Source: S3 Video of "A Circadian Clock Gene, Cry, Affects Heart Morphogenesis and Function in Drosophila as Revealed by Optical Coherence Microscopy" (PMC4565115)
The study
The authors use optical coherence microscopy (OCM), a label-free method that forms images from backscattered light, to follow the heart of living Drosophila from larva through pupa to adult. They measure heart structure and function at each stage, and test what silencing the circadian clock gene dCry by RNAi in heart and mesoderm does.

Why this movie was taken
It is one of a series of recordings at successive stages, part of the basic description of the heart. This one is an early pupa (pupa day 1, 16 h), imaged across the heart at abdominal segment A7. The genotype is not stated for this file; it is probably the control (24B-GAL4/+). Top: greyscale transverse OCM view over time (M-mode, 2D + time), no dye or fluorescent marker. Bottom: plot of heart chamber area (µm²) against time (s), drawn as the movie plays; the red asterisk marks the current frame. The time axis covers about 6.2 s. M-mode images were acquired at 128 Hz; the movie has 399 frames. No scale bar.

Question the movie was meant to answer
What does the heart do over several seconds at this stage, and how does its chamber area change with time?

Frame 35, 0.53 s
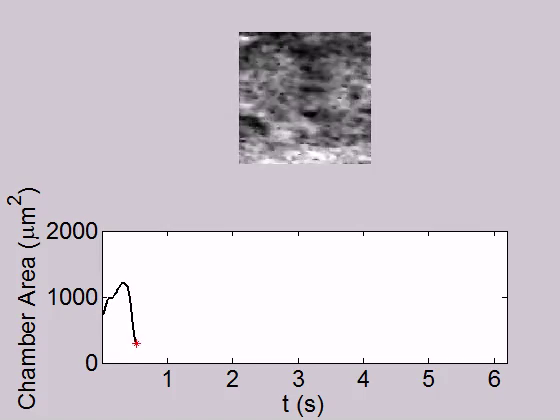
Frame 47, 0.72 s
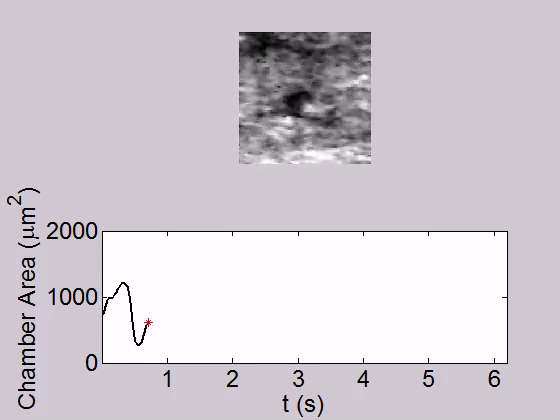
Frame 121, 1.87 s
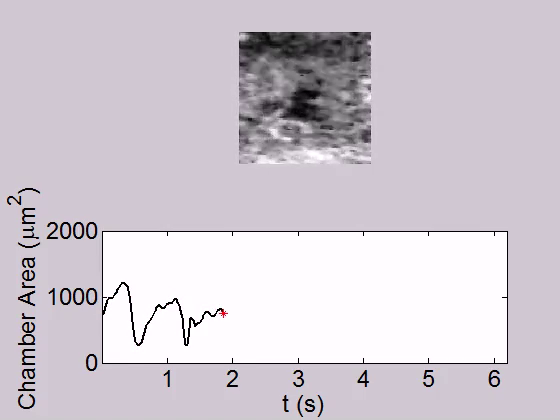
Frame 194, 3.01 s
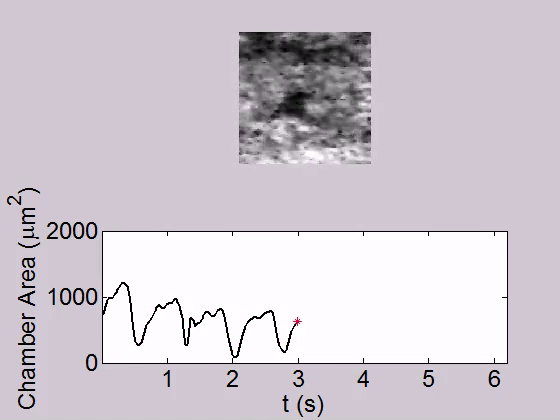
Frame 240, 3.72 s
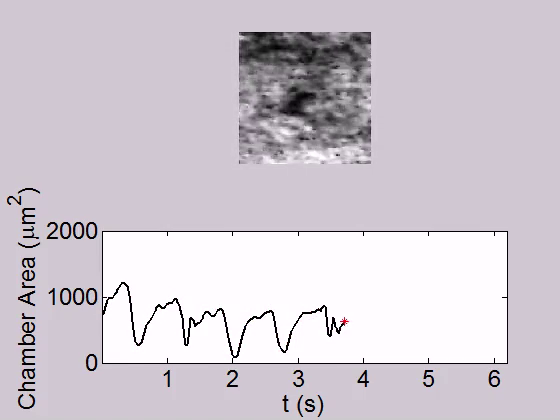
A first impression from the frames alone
A strongly scattering body crosses the reopening lumen on a fixed path after every closure. The kymograph shows the same bright streak after each of the eight closures. It starts at the dorsal edge of the shut lumen, moves ventrally within about 0.1 s, then lingers and fades while the lumen is open. In the section, the lumen reopens as a crescent around it (0.70, 2.12, 2.29, 2.82, 5.13 s). Hemocytes carried in hemolymph should vary in position and timing from beat to beat, so this repetition favours something attached. Candidates are an ostial lip or valve flap swinging with inflow, a fold of cardiomyocyte wall that unfolds late, or out-of-plane wall pulled through the section. The background does not mention it. If it is an ostial lip, label-free OCM would be reporting valve motion in a pupal heart.

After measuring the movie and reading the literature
A bulge swings through the reopening pupal heart
In one early fly pupa, a bright lump at the side of the heart moves into the middle as the heart closes and swings back along the same path in all eight beats, so it is probably attached tissue and not a drifting blood cell, but whether it is a valve lip could not be tested.

Three things the interpretation needs cannot be tested in this movie: whether the body is attached, what cell it is, and how far the section lies from an ostium. One test that could be run, a match in the larval movies, came out against the valve reading.

What is seen is firm for one pupa. In 8/8 beats a bright spot shifts ventrally by 5 to 12 pixels between three and eight frames after closure; open-phase windows gave no such shift in 1962 overlapping samples. The average moves 12 pixels in about 90 ms, and odd and even beats reproduce the sequence separately.

The first reader's story changes in two ways. The body is already at the right lumen edge before closure in 8/8 beats, and a bright spot remains at the right wall through the open phase in the frames tested. The fading in the original kymograph comes from the sampled line. So it leaves the wall's resting position and returns; it does not cross and vanish.

This makes a free hemocyte unlikely. Attached wall tissue is the best reading, by inference. A larval ostial lip is possible: ostia are lateral and protruding, and OCT has shown them moving in L3 larvae, while the posterior segments are not yet destroyed at 16 h. But only one side shows the body, no opening is visible, the bright patch in the L3 A7 lumen does not swing, and the L2 frames viewed show none. The L3 patch was in all 30 cycles, but it is not a repeat of this finding.

Two rivals remain. Surrounding texture decorrelates at closure and single-beat positions scatter there, so bulk or out-of-plane motion may shape the path. The central body could also be the whole collapsed tube, as in L3 systole. The dark pocket beside it does connect stepwise to the later lumen, which argues against this, but the link is thin at +6 and jumps at +7.

The paper does not mention the body in the text read or in Figs 1-2, S1-S3 Figs or S1 Table. The plotted chamber area is far below the paper's control mean for 16 h, so this heart or section may be atypical. With ostial motion already published in larvae, this is at most a new case of a known kind.

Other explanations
1. Wall drawn through a fixed plane by out-of-plane or bulk motion: ~30% as a major contributor, and it can coexist with attached wall. For: texture decorrelation at closure and scattered positions at 0 to +2. Against: frame-by-frame progression from +3 to +8 in 8/8 beats. Block matching gave ambiguous jumps and cannot settle it.
2. The whole collapsed tube seen as a bright disc in dark pericardial space at -4 to -1: ~15%. For: S2 Fig and the L3 movie show dark space opening around the contracted tube, and a dark column opens dorsally here. Against: the dark pocket ventral to the body at +2 overlaps step by step with the diastolic lumen to +14 (overlap of the smaller region 0.75-0.98; odd 0.79-0.97, even 0.68-0.96). Weak point: the link narrows to ~125-130 px at +6 and then jumps to ~425 px at +7, so merging of two separate dark spaces is not excluded.
3. Free hemocyte or particle: ~5%. Against: same path in 8/8 beats and bright spot at the wall afterwards. A stuck hemocyte is not excluded.
4. Speckle, display or segmentation artefact: ~3%. Against: split-half agreement and 0/1962 in the open-phase null. The plotted area was not used to find the body.

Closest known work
Nearest: PMC3003684 (opened in part). En-face OCT of live third-instar larvae images lateral protruding ostia and a single ostial cell pair moving through the contraction cycle. Same: label-free OCT, Drosophila, lateral tissue projecting into the lumen and moving each beat. Differs: larva, en-face, ostia located on the heart axis. Left as new: the stereotyped transverse path in one 16 h pupa, unidentified.
PMC5044875 (keyword passages): ostial cells are inflow tracts; the two posterior larval pairs are histolysed in pupariation. Anatomy only.
PMC11925464 (keyword passages): larval intracardiac valve and ostia by other microscopy.
PMC10710430 (keyword passages): OCM fly-heart segmentation; no ostia or valve passage returned.
PMC10130661 (keyword passages): review naming ostia as inflow valves.
PMC7324573 (not opened): OCM with optogenetic pacing.

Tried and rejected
First alignment by lumen brightness found four of eight closures and mislabelled frames as 7.8 ms; replaced by eight-beat alignment. Wide-window tracking locked onto the ventral band at -8 and +10 to +14; a fixed wall position was then measured. Block matching was ambiguous. L3 patch as the same structure: tested, no matching swing. Per-beat L3 tracking is unreliable late because the window reaches the wall.

